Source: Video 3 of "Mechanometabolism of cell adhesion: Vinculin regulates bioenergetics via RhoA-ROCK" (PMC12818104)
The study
The authors ask how the focal adhesion protein vinculin relates to cell energetics, cell shape and migration. They compare parental MDA-MB-231 human breast adenocarcinoma cells with a CRISPR/Cas9 vinculin-knockout line, on flat surfaces and embedded in collagen.

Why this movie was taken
It is the parental (vinculin-expressing, untreated) example for the 3D migration measurements; a separate movie shows a knockout cell. Cells were embedded in a 1.5 mg/ml rat tail type I collagen gel and left overnight to settle and spread. Imaging is phase contrast with a 10×/0.3 NA objective at 37°C and 5% CO2, with no fluorescent marker; grey levels are phase-contrast only. Single panel, 37 frames, 10 min apart, so about 6 h in total. The methods say 3D cells were measured 15–21 h after seeding; that this clip covers exactly that window is likely but not stated. No clock is printed. Scale bar (white, lower right) 20 µm. The caption does not say which object in the field is the cell of interest.

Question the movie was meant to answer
How does a parental MDA-MB-231 cell move through a 3D collagen matrix over several hours, in speed, direction and shape?

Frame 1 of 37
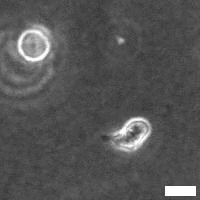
A breast cancer cell embedded in fibrillar type I collagen is polarised but still compact, probably engaging the matrix at one end. It is pear-shaped, roughly 28 µm long, with a broad rounded body on one side and a narrower, tapering end on the other, where a short dark process extends into the gel. A single frame cannot say whether that taper is a leading protrusion or a trailing tail.

MDA-MB-231 cells are mesenchymal-like. In other 3D collagen work, they move by pushing actin-rich protrusions between fibres, gripping collagen through integrins, and pulling the body and stiff nucleus forward with actomyosin contraction before releasing the rear. Vinculin binds talin and actin at these adhesions, reinforcing the link under load, and these parental cells retain it. The cycle costs ATP, which is why the study ties vinculin to energetics as well as to shape and speed. Neither adhesions, vinculin nor ATP is visible here, and the fibres are not resolved, so the readout is outline and displacement.

The second cell-sized object, a smooth sphere about 20 µm across, shows no protrusions; it is probably a rounded cell that has not spread, is dividing or is dying. The polarised cell is the likelier subject, and this frame sets its starting position.

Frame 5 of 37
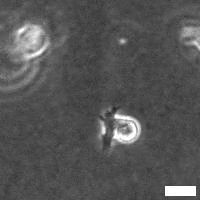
The cell settles on a front: it swaps its single tapering process for a broad, spread protrusion, and the rounded body follows. The taper noted earlier thus marks the leading side, at least for now. The first process shortens within 10 min while another pushes out from the cell's flank. By 20 min a phase-dark zone crosses the old tapered end, and by 40 min it is about 28 µm wide, with spiky branches at both ends. Actin polymerisation probably drives these branches along several collagen fibres at once.

The rear advances roughly 6–7 µm, mostly between 10 and 30 min, then nearly stalls while the front keeps widening sideways. This fits integrin anchorage at the front followed by actomyosin contraction, with vinculin possibly bearing the load, but passive pulling by the gel is not excluded.

The spherical cell loses its smooth outline, through either surface activity or defocus, and another cell comes into view at the field's edge.

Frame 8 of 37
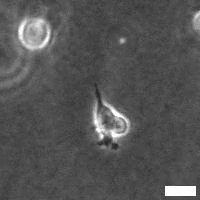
The cell has not yet committed to one front: protrusions at opposite ends of its spread zone compete, so "settles on a front" was premature. Within 10 min it withdraws one arm, while the other end fans into three stubby branches. By 20 min a single tapered process dominates that end. By 30 min a thin spike about 14 µm long stands there instead, its tip roughly 10 µm to one side of the earlier one; the process has either swung across or been replaced by a neighbour. In the last 10 min, a new branched cluster also emerges near the withdrawn arm's site, making the cell bipolar, roughly across its earlier direction of travel.

Local actin assembly probably tests several collagen paths, with poorly anchored branches retracting, though adhesions are not visible.

The rounded rear advances about 7 µm, moving faster in each successive interval, and shrinks as the middle fills out. Contents are therefore probably being pulled or squeezed forward by actomyosin, perhaps with the nucleus.

The neighbouring sphere regains a smooth outline, favouring defocus over earlier surface activity.

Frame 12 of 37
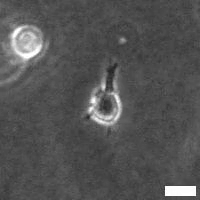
The cell resolves its two-ended contest by turning and moving: it keeps one pole as the front, converts the other into a tail, and carries its body roughly 13 µm along this axis, across its earlier travel. Within 10 min the spike at the future front is replaced by two stubs, its reach falling about 10 µm, while the opposite cluster becomes one stout process. The front then rebuilds as a fan of branches while the tail thins to a filament about 20 µm long by 30 min. Nearly all the body's advance falls in these 20 min, with the tail still attached, so the branched front probably grips collagen and actomyosin draws the contents forward, stretching the tail.

In the last 10 min that filament is lost except for a faint remnant, the body rounds up, and the front arms give way to one process about 17 µm long. Rear adhesions probably released under tension, yet the trailing edge gains only a few micrometres and the body centre hardly moves. The rounded "rear" of earlier notes was absorbed into the body, so it was not a lasting rear.

The neighbouring sphere shifts about 6–9 µm in the last step while nearby debris stays put, excluding stage drift, though its image also changes with focus.

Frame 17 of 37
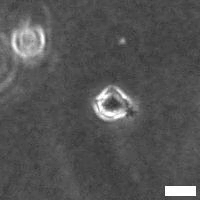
The cell makes a serious attempt to migrate along its chosen axis, then abandons it. Its single front process grows from about 18 to 40 µm in 20 min, speeding up in the second interval, while a rounded bulge on the flank, possibly a bleb, is drawn in. The body's trailing edge advances roughly 6 µm by 30 min, so the extended front probably gripped collagen and transmitted actomyosin pull.

Between 20 and 30 min the tip withdraws about 18 µm and the process becomes a broad wedge. By 40 min it is gone, and the rear slips back about 4 µm. That recoil suggests front adhesions failed or were released before the rear was secured, although stretched collagen relaxing could contribute.

By 50 min the cell is compact and angular, with a short branched stub on its flank, roughly perpendicular to the lost front. Net body displacement is only about 4–5 µm, and nearly all of it is sideways, toward this stub; along the lost front's axis the body has gained about 1 µm. The front called "kept" in the last note was therefore temporary.

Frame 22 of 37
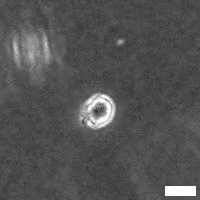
The cell repolarises again and this time moves its body, travelling roughly 9–10 µm away from the flank stub seen last. It withdraws that stub and rounds up within 10 min, then by 20 min pulls itself into a triangle with three processes competing. The far process loses: by 30 min its tip has retracted about 13 µm, while the opposite side fans into a branched front. Rear release with continued anchorage on the branched side would explain this, though adhesions remain invisible.

The winning front does not last. By 40 min it has shrunk to two short processes and a new stub appears on another flank. By 50 min only a small ruffled patch remains, on the side the body is moving toward. The body's last two steps run nearly across the branched front's direction, so that front did not simply tow it. Local actin assembly and contraction are probably resetting polarity every 10–20 min, though processes tilting out of focus may be missed.

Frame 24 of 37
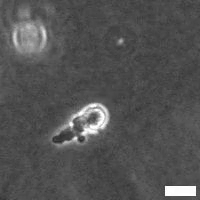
The cell repolarises within 20 min, and this time front and rear advance together. The ruffled patch left on the rounded body was probably an incipient front, because the new process grows from that side. By 10 min it is a ragged, phase-dark cluster about 10 µm farther out, with a second, smaller protrusion competing from another flank. By 20 min that rival is gone from its site, and the winner is a thick process whose tip has gained roughly another 12 µm, making the cell about 42 µm long.

The rounded rear moves some 7 µm toward the front, slightly faster in the second interval, and the body narrows into the process. Front adhesions probably hold collagen while actomyosin draws the body in, although rear contraction squeezing cytoplasm forward would look similar.

A rounded knob about 5 µm wide appears beside the process base: a bleb, or a branch seen end-on. As earlier fronts failed after comparable extension, persistence is unproven.

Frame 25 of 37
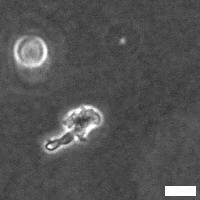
The cell keeps its front for a third interval and moves as a unit along it, though protrusion is slowing. The tip gains roughly another 6 µm, about half its previous step, while the rear follows by about 4 µm, so cell length hardly changes. Front anchorage with actomyosin pulling, and enough rear release to let the body follow, would explain this coupling.

The body does not narrow further into the process: it loses its round outline and bulges into a shoulder beside the process base, giving a helmet shape. Cytoplasm, perhaps with the nucleus, may be piling up against a tight collagen gap, but a new side protrusion is equally possible. The process pinches in the middle behind a phase-bright, swollen tip, which suggests thickening or a tilt out of focus. The small knob becomes a ragged stub, so it was not simply a stable round bleb.

The neighbouring sphere shifts about 9–10 µm without visible protrusions while debris barely moves, but this returns it almost to where it lay 20 min earlier and its image sharpens at the same time. A brief wobble of a loosely held cell, or an optical displacement while out of focus, fits better than net travel.

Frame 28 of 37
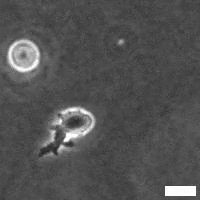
The cell loses ground at its front, then rebuilds it on roughly the same side, so a faltering front can recover rather than be abandoned, as the pole whose spike collapsed early in the movie also did. The tip draws back about 4 µm in 10 min and the process is short and stout by 20 min, yet it regrows about 8–9 µm in the last step as a branched, phase-dark process. Some anchorage probably survived, letting actin assembly restart along nearby collagen fibres.

Two side protrusions compete meanwhile. The shoulder carries a dark stub, which favours the side-protrusion reading over cargo piling up at a gap. The flank between this stub and the front is pulled straight by 20 min, as if tensed between two grips, before the stub fades. The stub at the process base enlarges and disappears, and a new prong appears near there.

The rear gains about 5 µm, mostly between 10 and 20 min while the front is short, fitting actomyosin contraction. The body ends as a smooth oval, with cell length back near 42 µm.

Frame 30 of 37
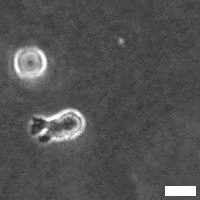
The cell steers by switching fronts rather than bending one: it gives up the front it had just rebuilt and heads about 40° away along a new one, so the recovery in the last note was short-lived. Within 10 min the branched process collapses to thin remnants, its farthest point drawing back about 11 µm, while a slender process emerges from the flank where small stubs had been. By 20 min that process has advanced roughly another 8 µm and broadened into a dark, ragged lobe, with a smaller lobe beside it, perhaps a second branch around a fibre.

The rear advances about 3 µm in each interval despite the switch, and the round body elongates into the front. Steady rear contraction, with local actin assembly choosing the direction, would explain this, though traction from the new front may contribute.

The neighbouring sphere shifts about 6 µm, roughly toward this cell, and its sides flatten slightly. Gel tension or weak motility of its own could explain that.

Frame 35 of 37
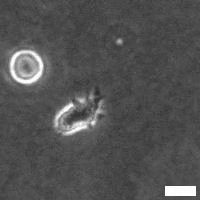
The cell reverses: the rounded rear it had been drawing in becomes its new front, so the steady rear contraction I proposed earlier did not lock its polarity. At first the old front gains about 7 µm and fans out, with the rear following by about 3 µm. By 20 min it has narrowed and withdrawn about 4 µm while a spiky cluster competes from the flank. By 30 min the old front has dwindled, but the flank cluster has condensed into one thin process reaching almost 10 µm farther out, and the nearly round body has shifted roughly 5 µm toward that flank. A third direction was therefore tried before the reversal.

By 40 min the flank process has shrunk to remnants and a branched front has emerged from the former rear, while a thin process at the old front still holds. The cell is stretched to about 43 µm with straight sides, probably under tension between two anchorages. In the last 10 min that tail disappears and the body jumps roughly 12–14 µm as the new front spreads. Tail release under actomyosin tension best explains the pairing, though adhesions, and the order of events within this interval, remain unseen.

The neighbouring sphere is smoothly round again, so its flattening was transient or due to defocus.

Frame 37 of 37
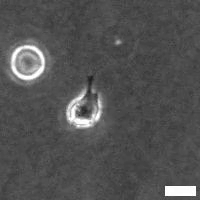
The cell consolidates its reversed front by selection among branches, then stalls behind the survivor. In the first 10 min it draws its rear forward about 7 µm and shortens into a rounded body, while the broad ragged front resolves into a short stub and a longer forked branch. In the last 10 min the longer branch withdraws roughly 13 µm to a remnant, and the stub becomes a process about 11 µm long with a splayed tip. This swings the cell's axis by about 40°, again by switching branches rather than bending one. The rear barely advances meanwhile.

The splayed tip may grip a collagen fork, and actomyosin tension probably shapes the tapered neck, but without further body movement neither firm anchorage nor effective pulling is shown.

The movie ends with a pear shape like the first, yet that shape predicts little: individual processes here mostly lasted 10–40 min, and even the most persistent leading side held for only about an hour, giving bursts of travel, turns and reversals rather than steady migration. This one cell cannot show what vinculin or ATP supply contributes.

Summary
This breast cancer cell moves through collagen by trying out processes, keeping one briefly as a front, drawing its rounded body after it, then choosing again. In other 3D work, actin assembly drives such processes, integrin adhesions grip fibres and actomyosin pulls the body; here only shape and displacement are visible.

From 0 to 70 min, the body advanced while protrusions competed at both ends of its spread zone. By 110 min the cell had turned, carried its body about 13 µm along the new axis, lost a thin tail and formed one front. That front reached about 40 µm by 130 min, then was withdrawn by 150 min. After repolarising repeatedly, the cell advanced front and rear together from 210 to 240 min. It withdrew and rebuilt that front by 270 min, then replaced it with one about 40° away by 290 min. After a brief attempt from its flank at 320 min, the former rear became the front around 330 min; the opposite tail disappeared by 340 min as the body jumped about 12–14 µm. By 360 min it was pear-shaped, with a newly selected process.

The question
The movie answers this partly: clearly for this cell, but not for the parental population. The body ended roughly 34 µm from its start, a net rate near 0.1 µm/min. Followed frame by frame, its centre covered about 145–165 µm, or 0.4–0.45 µm/min, in steps averaging about 4 µm per 10 min. Net-to-path ratio is therefore only about 0.2, rising to about 0.3 if the track is smoothed over 30 min, because shape changes inflate short steps. In other collagen work, MDA-MB-231 tracks also show backtracking and confined movement (PMC6853323).

Direction changed repeatedly, most clearly between frames 12 and 24 and between 28 and 37. Shape alternated between compact (frame 22), pear-like (frames 1 and 37) and elongated (frames 14, 24 and 28). Movement out of the focal plane is missed. The companion knockout cell, tracked the same way, covered a similar path of about 160–200 µm but ended only about 24 µm away; one cell per line cannot assign that difference to vinculin.

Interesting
1. The cell steers mainly by replacing fronts, not bending them (frames 28–30 and 35–37). Branches may compete for actin regulators or for well-anchored fibres; in other work, local Rac1 activation enhanced protrusions and limited retractions in 3D collagen (PMC8942371). I am confident of the switching, not its cause. Imaging actin with collagen reflectance, then photoactivating Rac in a losing branch, would test this.

2. The body's largest jump accompanied tail loss (frames 34–35), but tail loss did not always matter: between frames 9 and 11 the body moved about 12 µm with its tail attached, then hardly moved when that tail went (frame 12). Rear release may limit speed only when both ends are anchored. In other 3D work, RhoA-driven contraction retracts the rear rapidly (PMC6863396). Confidence is low to moderate, since 10 min intervals hide the order. Faster imaging of labelled adhesions and fibre displacement, plus laser cutting of the tail, would test it.

3. The neighbouring sphere ended about 12 µm from its start without clear sustained protrusions, after several shifts of 6–10 µm, one of which was undone within 20 min; nearby debris ended about 2 µm from its start. It could be loosely held, pulled by gel strain or weakly motile, and defocus may exaggerate single jumps. Confidence in the net movement is good, but low in its cause, because the debris may lie at another depth. Embedded beads, a viability dye and z-stacks would separate these.

